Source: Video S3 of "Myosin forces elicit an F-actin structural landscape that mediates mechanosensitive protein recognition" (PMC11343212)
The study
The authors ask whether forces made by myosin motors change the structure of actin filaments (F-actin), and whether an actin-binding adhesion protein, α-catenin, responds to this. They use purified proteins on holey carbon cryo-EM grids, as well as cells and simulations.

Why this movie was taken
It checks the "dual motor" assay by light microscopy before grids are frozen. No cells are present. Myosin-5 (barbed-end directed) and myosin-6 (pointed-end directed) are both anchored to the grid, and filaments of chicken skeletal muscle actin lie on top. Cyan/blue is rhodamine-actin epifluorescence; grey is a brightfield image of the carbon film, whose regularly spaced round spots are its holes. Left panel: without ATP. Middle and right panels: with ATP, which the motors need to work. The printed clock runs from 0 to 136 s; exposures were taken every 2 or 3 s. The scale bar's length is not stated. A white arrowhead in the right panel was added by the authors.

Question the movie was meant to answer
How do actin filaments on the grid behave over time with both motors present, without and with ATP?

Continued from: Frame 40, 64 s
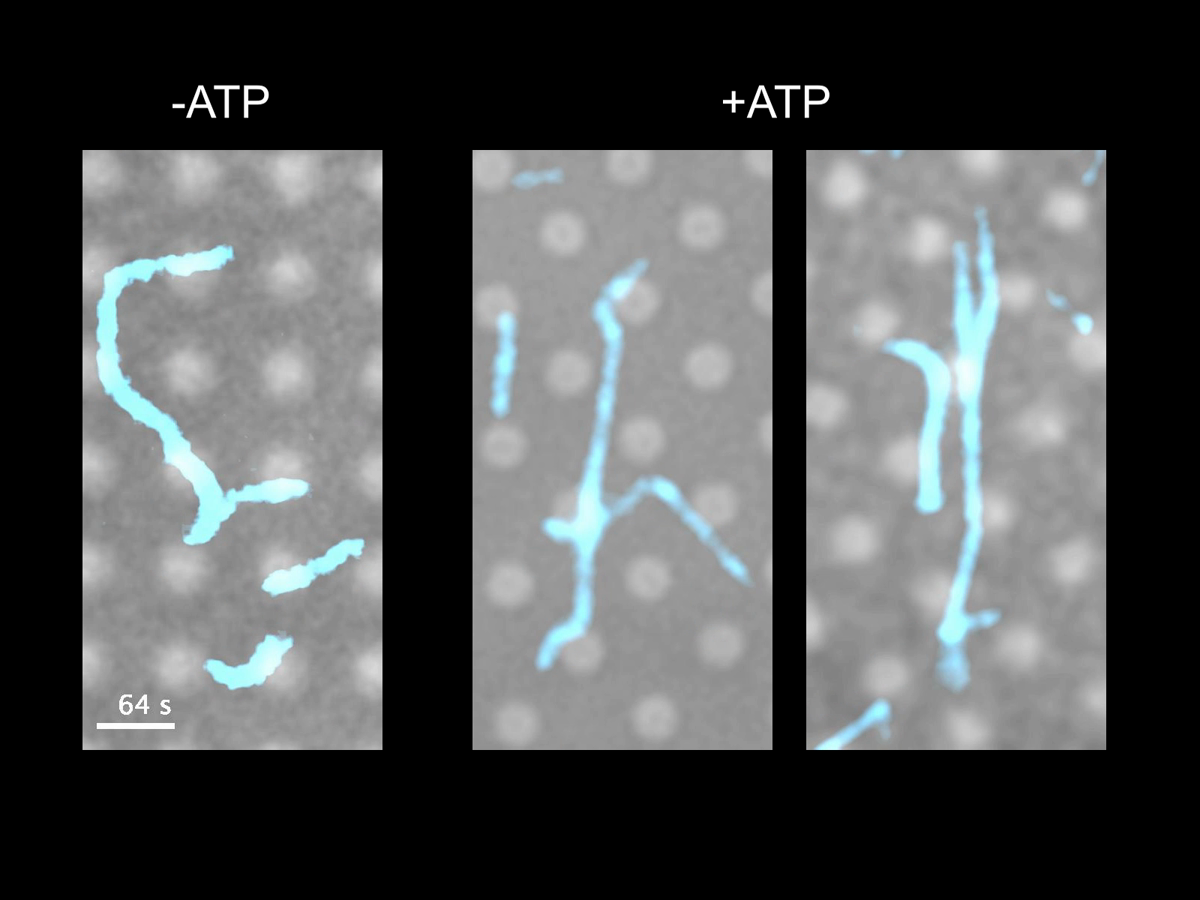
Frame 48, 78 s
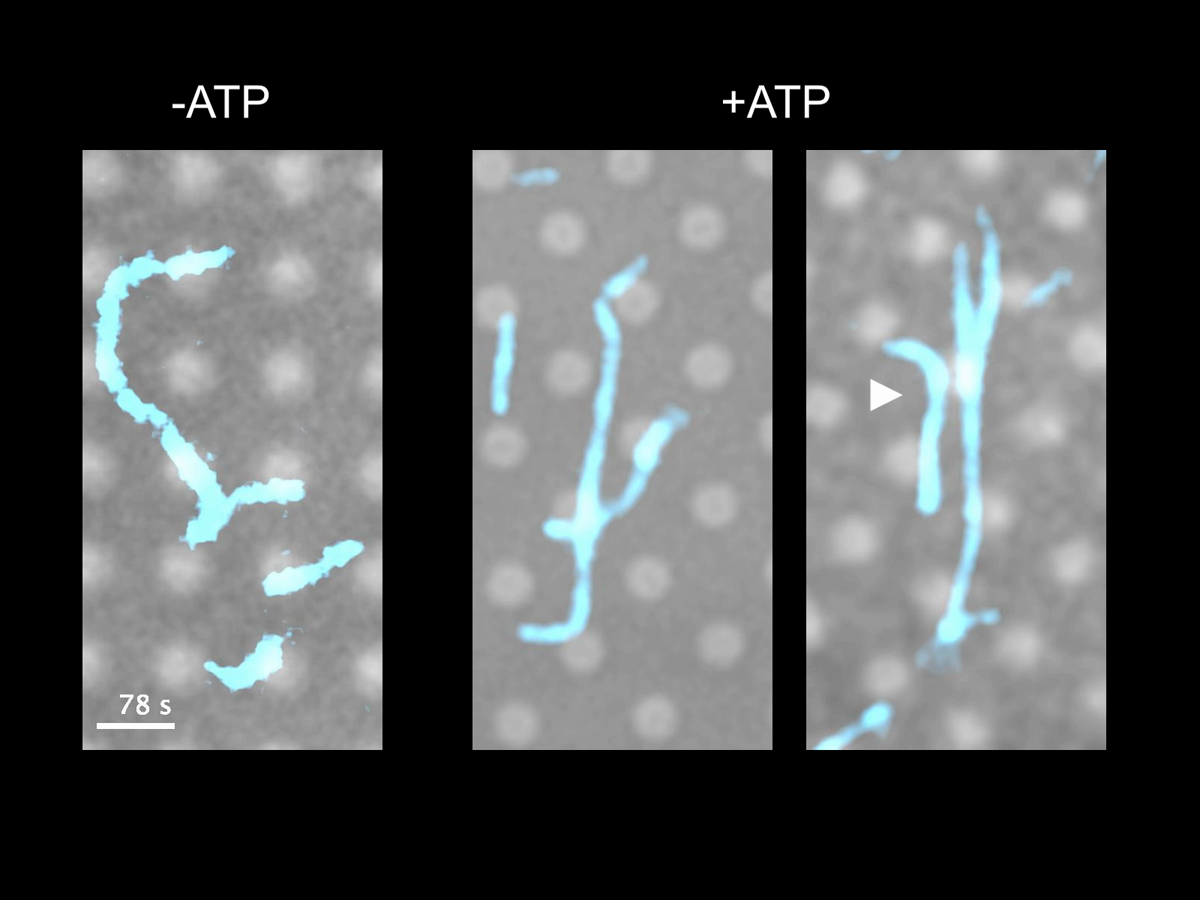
With ATP, the middle network's side arm breaks and then loses its hold on the carbon. Its outer tip bends sharply at 66 s, and by 70 s everything beyond that bend is gone except a speck, which disappears by 72 s. Loss at the kink suggests that bending or motor pulling broke the bundle there; in a reconstituted actin cortex, myosin compression is known to buckle and break filaments (PMC3545444). Photodamage could have weakened the site. The shortened arm keeps its crown through 74 s, then straightens outward by 76 s and turns toward the main shaft by 78 s, so the crown's attachment probably failed and motors or thermal motion swung the freed arm. Its slight further shortening may be tilt or folding rather than loss.

The same network's foot turns into a right-angled hook by 70 s and stays there, suggesting recapture by motors. In the right panel, the bundle's foot keeps swinging, while the hooked bundle marked by the authors stays still. ATP-free actin keeps its layout.

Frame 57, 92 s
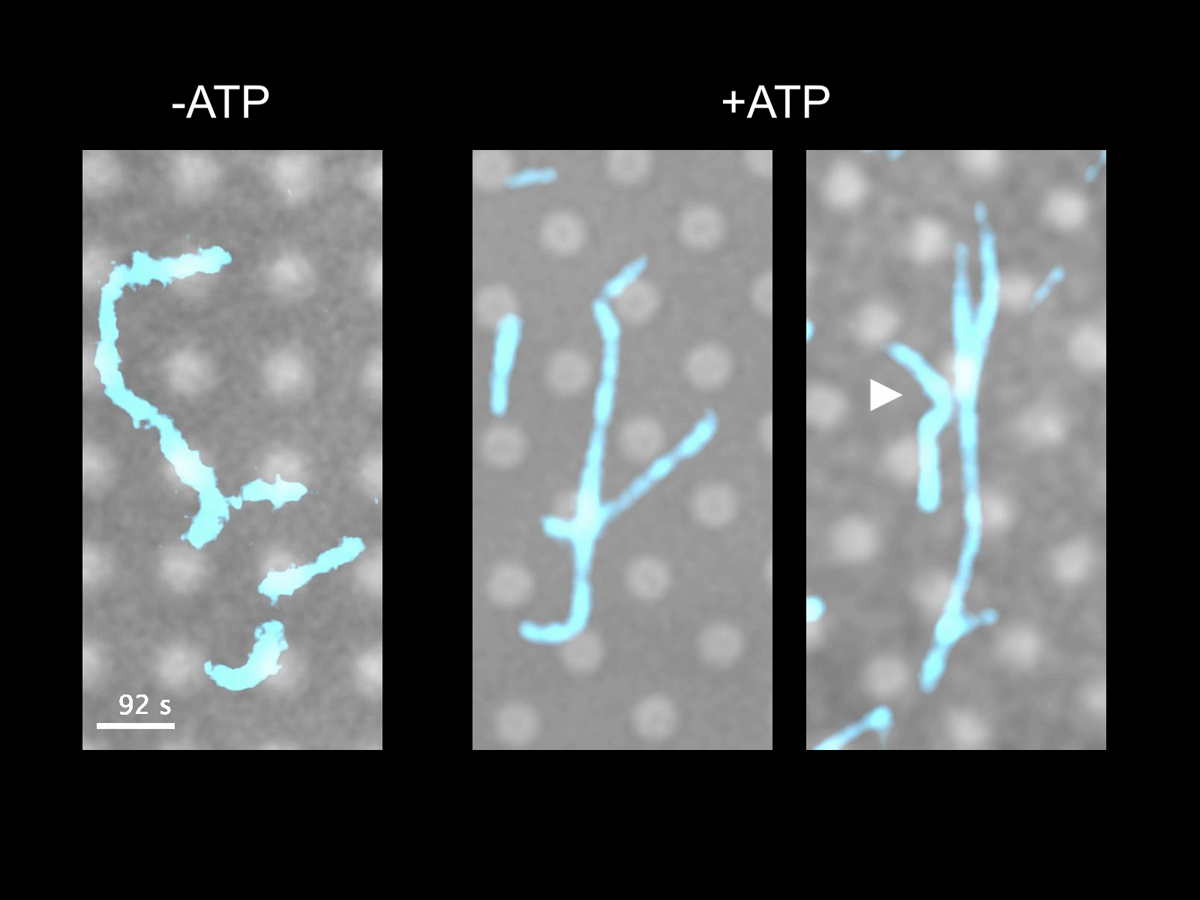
With ATP, the hooked bundle marked by the authors finally yields after more than a minute of stillness. The first part to move is its lower end, which had not shifted measurably before: at 82 s it begins to swing away from the neighbouring bundle, and at 84 s it is displaced by roughly half a bundle width while the arch above is still smooth. By 86 s that end is back exactly where it was, and the arch has become a sharp elbow that tightens slightly by 92 s. The lower grip probably failed briefly and was remade, and the bundle was then pushed inward between two held regions until it buckled, as opposed motors would do. A sideways pull from a motor near the elbow, or from the adjacent bundle, could do the same. It has not broken.

The middle network's freed side arm folds inward by 80 s until its tip lies against the main shaft, then swings out and is straight by 86 s. It regains length, supporting tilt or folding, not loss, at 78 s. Such a reversal suggests loose tethering with brief capture, by motors or thermal motion. The right-hand bundle's fraying foot gathers into a steady tip by 86 s, probably re-anchored.

ATP-free actin keeps its layout.

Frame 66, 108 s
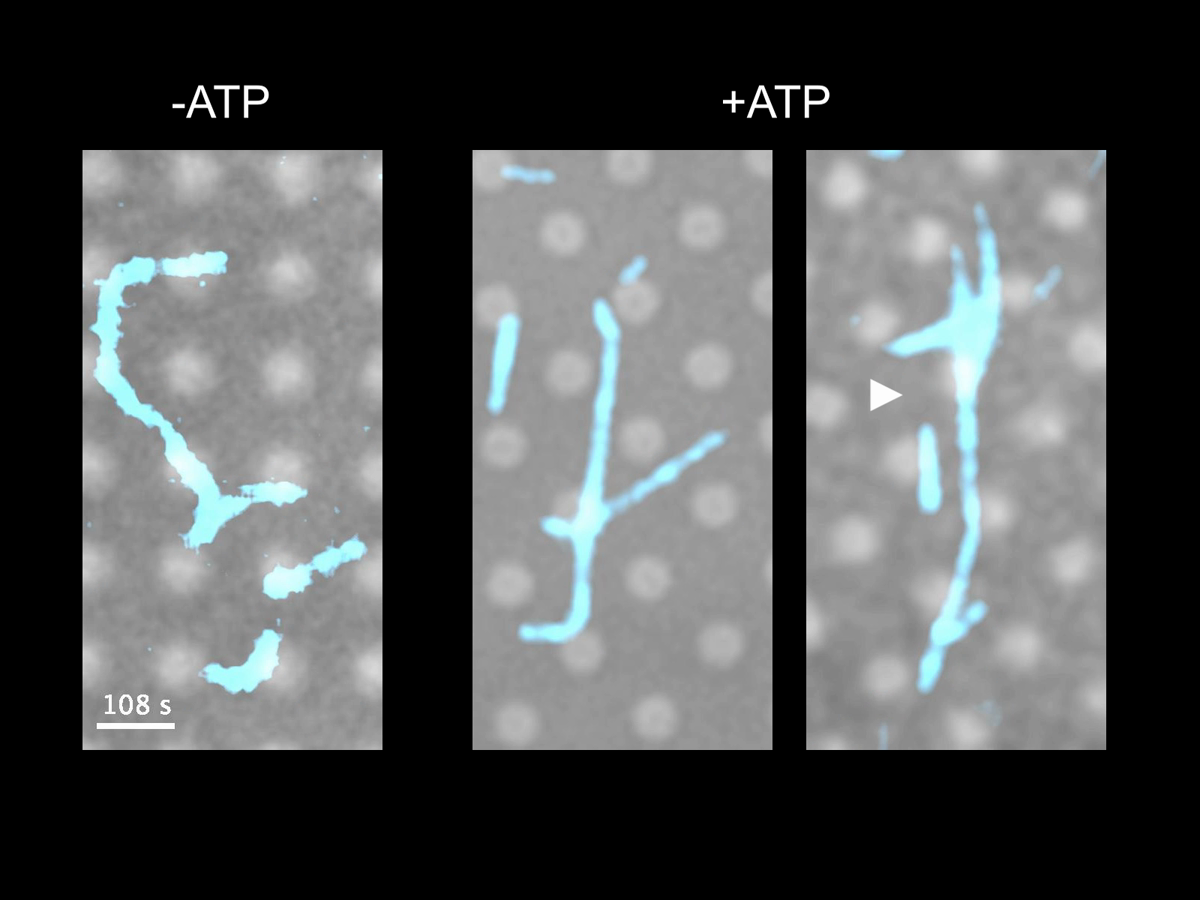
With ATP, the marked bundle breaks, so bending ended in rupture. It is still continuous through its elbow at 94 s, and by 96 s a gap lies just below the elbow, so severing took no more than 2 s. The lower piece keeps its place as a straight rod. The upper piece is smeared toward the neighbouring bundle at 96 s, pivots about its outer tip and lies across that bundle by 100 s, its freed end protruding beyond it. By 108 s that end has swung further up and the protrusion is gone. The pieces roughly account for the original length, favouring severing over filament loss. Motors compressing the bundle past its bending limit is the likely cause, as in other actomyosin systems where buckled filaments break (PMC3545444); a pull from the neighbour or photodamage at the elbow could contribute.

In the middle network, the upper stem thins at its kink at 98 s, recovers at 100 s, and by 102 s the part of the tip nearest the kink is gone. The remaining outer tip is as bright as before, so this is loss of actin at a bend and not bleaching. The filament at the bottom of the right panel and nearby edge specks vanish together by 96 s, probably detached. ATP-free actin keeps its layout despite its bends.

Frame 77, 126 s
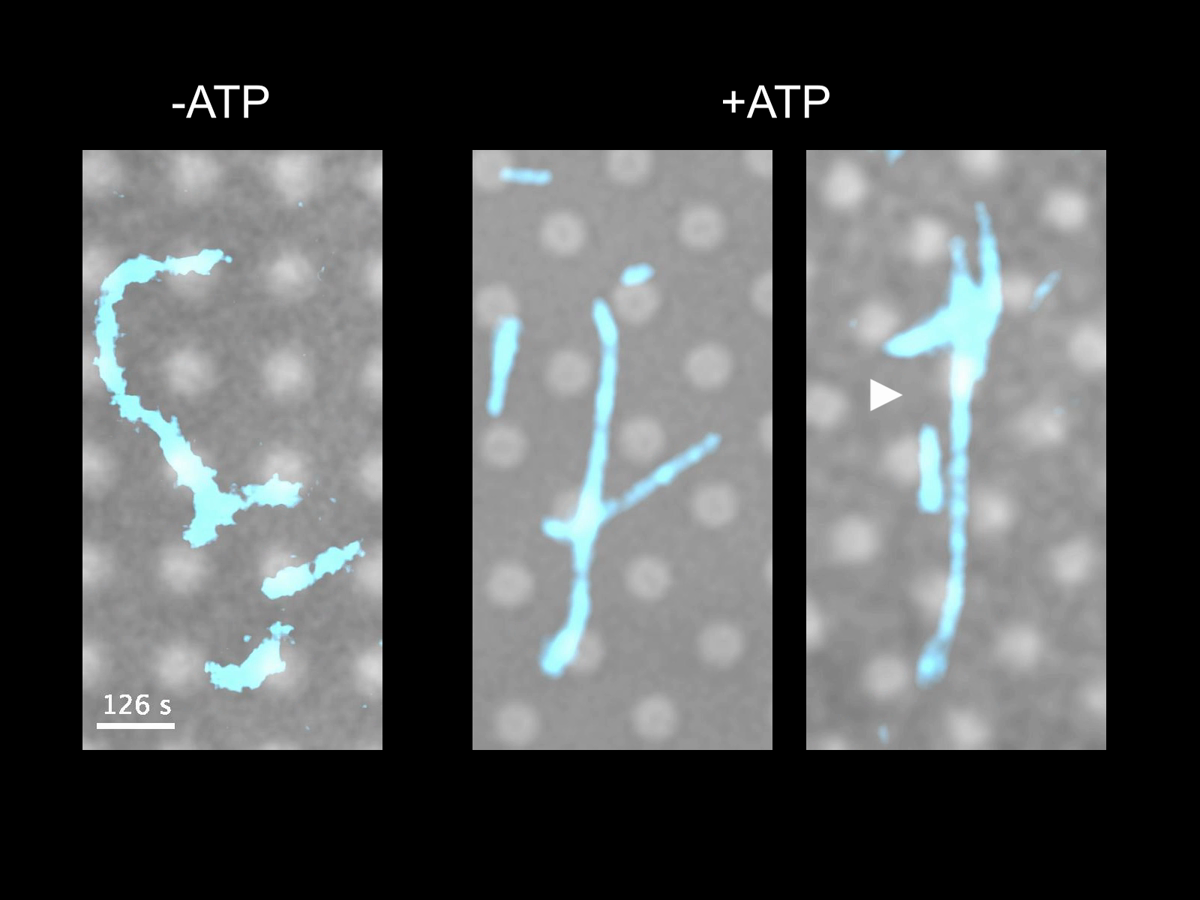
With ATP, bent bundles let go of their curvature without breaking, so attachments as well as filaments yield under load. The middle network's foot, hooked since 70 s, keeps its right angle through 116 s and has opened by 118 s, pointing down along the shaft with similar length. The long hold and quick release support recapture at 70 s and suggest that a motor holding the tip has now detached, letting bundle stiffness unbend it; motors pulling the tip could do the same. Above, the severed tip turns in place at 116 s, probably about one remaining attachment.

In the right panel, a short side rod at the bundle's foot swings downward by 110 s and is gone by 112 s, either detached or laid along the bundle. The bright clump seen nearby only at 116 s may be drifting actin, but need not be that rod. Between 120 and 122 s the bundle's lower half shifts sideways and straightens, and it stays so to 126 s. The severed lower rod stays put, presumably still gripped by motors, and ATP-free actin keeps its layout.

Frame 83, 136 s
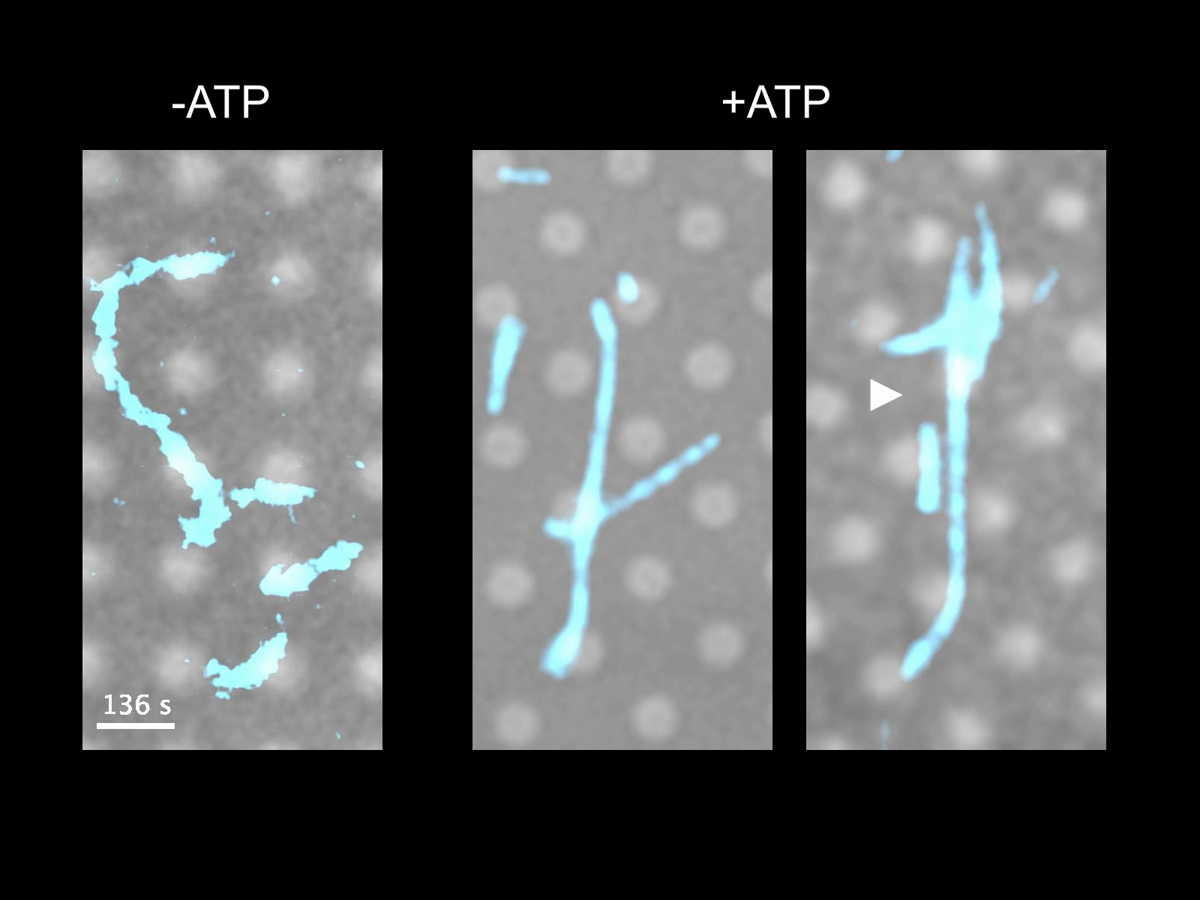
With ATP, motion now comes mainly from loosely held ends, while the longer bundles sit almost still, as expected where many motors grip each bundle and few hold its tips. In the right panel, the straightened lower bundle bends again: its foot sharpens by 130 s and swings outward, most clearly between 134 and 136 s, while the shaft above stays put. A motor capturing the tip probably pulled it aside, though thermal swinging could contribute. In the middle network, the severed tip turns through roughly a right angle between 128 and 132 s and then stays near upright, supporting a single pivot-like attachment. The broken lower rod remains in place, and the pieces do not rejoin.

ATP-free actin shows gaps that open and close between exposures, so these are weak-signal flicker, not breakage. The signal there has grown noisier, probably from bleaching, yet its centre-line still lies over the starting one after 136 s. Sustained remodelling was therefore seen only in the two fields with ATP, consistent with motor force, but the movie cannot show which motor pulled where.

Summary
Myosin-5 and myosin-6, both anchored to the carbon, walk toward opposite ends of actin. A filament held by both should therefore be pulled or compressed between them. Without ATP, actin kept its bent layout for 136 s, consistent with rigor attachment, which anchors filaments in an earlier dual-motor assay of this design (PMC7588232).

With ATP, actin was remodelled in bursts separated by long holds. In the right panel, the network's left arm gave way at 8–10 s, leaving a hooked bundle beside a mobile one. The mobile bundle's prongs closed up by 20 s and splayed again at 42 s. The hooked bundle stayed still until about 80 s; its lower end swung aside at 82–84 s and returned as a sharp elbow formed by 86 s. It was intact at 94 s and broken by 96 s. Its upper piece swung onto the neighbour by 100 s, while the lower rod stayed put.

In the middle panel, the side arm shifted at 16–20 s and 54–56 s, lost its outer part at 66–70 s, then swung freely and straightened by 86 s. Part of the upper stem's tip was lost by 102 s. Motor force probably drove these events, with thermal motion moving loosely held ends.

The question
With ATP, actin bends, splays, swings, straightens and breaks; without ATP, it stays in place. The movie answers this descriptive question clearly for these fields: compare 0 and 136 s in all panels, the right panel at 0 and 10 s, the middle panel at 46 and 92 s, and the marked bundle at 46, 84, 92 and 136 s. The long strands do not glide away, unlike the shorter unanchored filaments on myosin-5 alone in the paper's Video S2, which leave their starting positions within 10 s. That fits two motors holding each other back, although length and attachment also differ.

It only partly shows why. There is one ATP-free field, and this movie has no single-motor panel. In Video S4, actin anchored through seeds also breaks on myosin-6 alone or myosin-5 alone, so breakage by itself does not prove opposed pulling; an anchor plus one motor is enough. Motors and filament polarity are unseen. The carbon image is one still per panel, so it cannot report stage movement, though neighbouring strands that stay fixed rule out whole-field drift as the cause. Much of the actin is displayed at saturation and many strands look like bundles, so filament number and single-filament forces cannot be read.

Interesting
1. Several breaks occurred at bends, sometimes after long stillness (side arm at 66–70 s, marked bundle at 94–96 s, stem tip by 102 s). Curvature may concentrate stress, with failure waiting for a change in motor attachment: the marked bundle's lower end slipped just before its elbow formed. Moderately sure. A bend is not essential, since the myosin-6 bundle in Video S4 breaks while nearly straight. Photodamage could contribute. Vary light dose and motor density, and image labelled motors on polarity-marked single filaments.

2. The right bundle's prongs closed and splayed reversibly, though no crosslinker is listed. Motors may both hold filaments together and peel them apart; either motor alone gave ATP-dependent bundles in an earlier assay, with an actin-binding domain also present (PMC7588232). Weak sticking between filaments is an alternative, and closed prongs may only be unresolved. Low confidence. Test each motor alone without binding proteins, change salt, and mix two actin colours to follow component filaments.

3. With ATP, bends came and went: the side arm and middle foot ended straighter, but a hook at 70 s, the elbow at 86 s and a bent foot at 136 s were new. ATP-free bends simply persisted. Rigor heads may trap curvature that cycling motors both create and release. Moderately sure of the pattern, less of the cause. Measure curvature across many fields, adding ATP during imaging, with one or both motors.

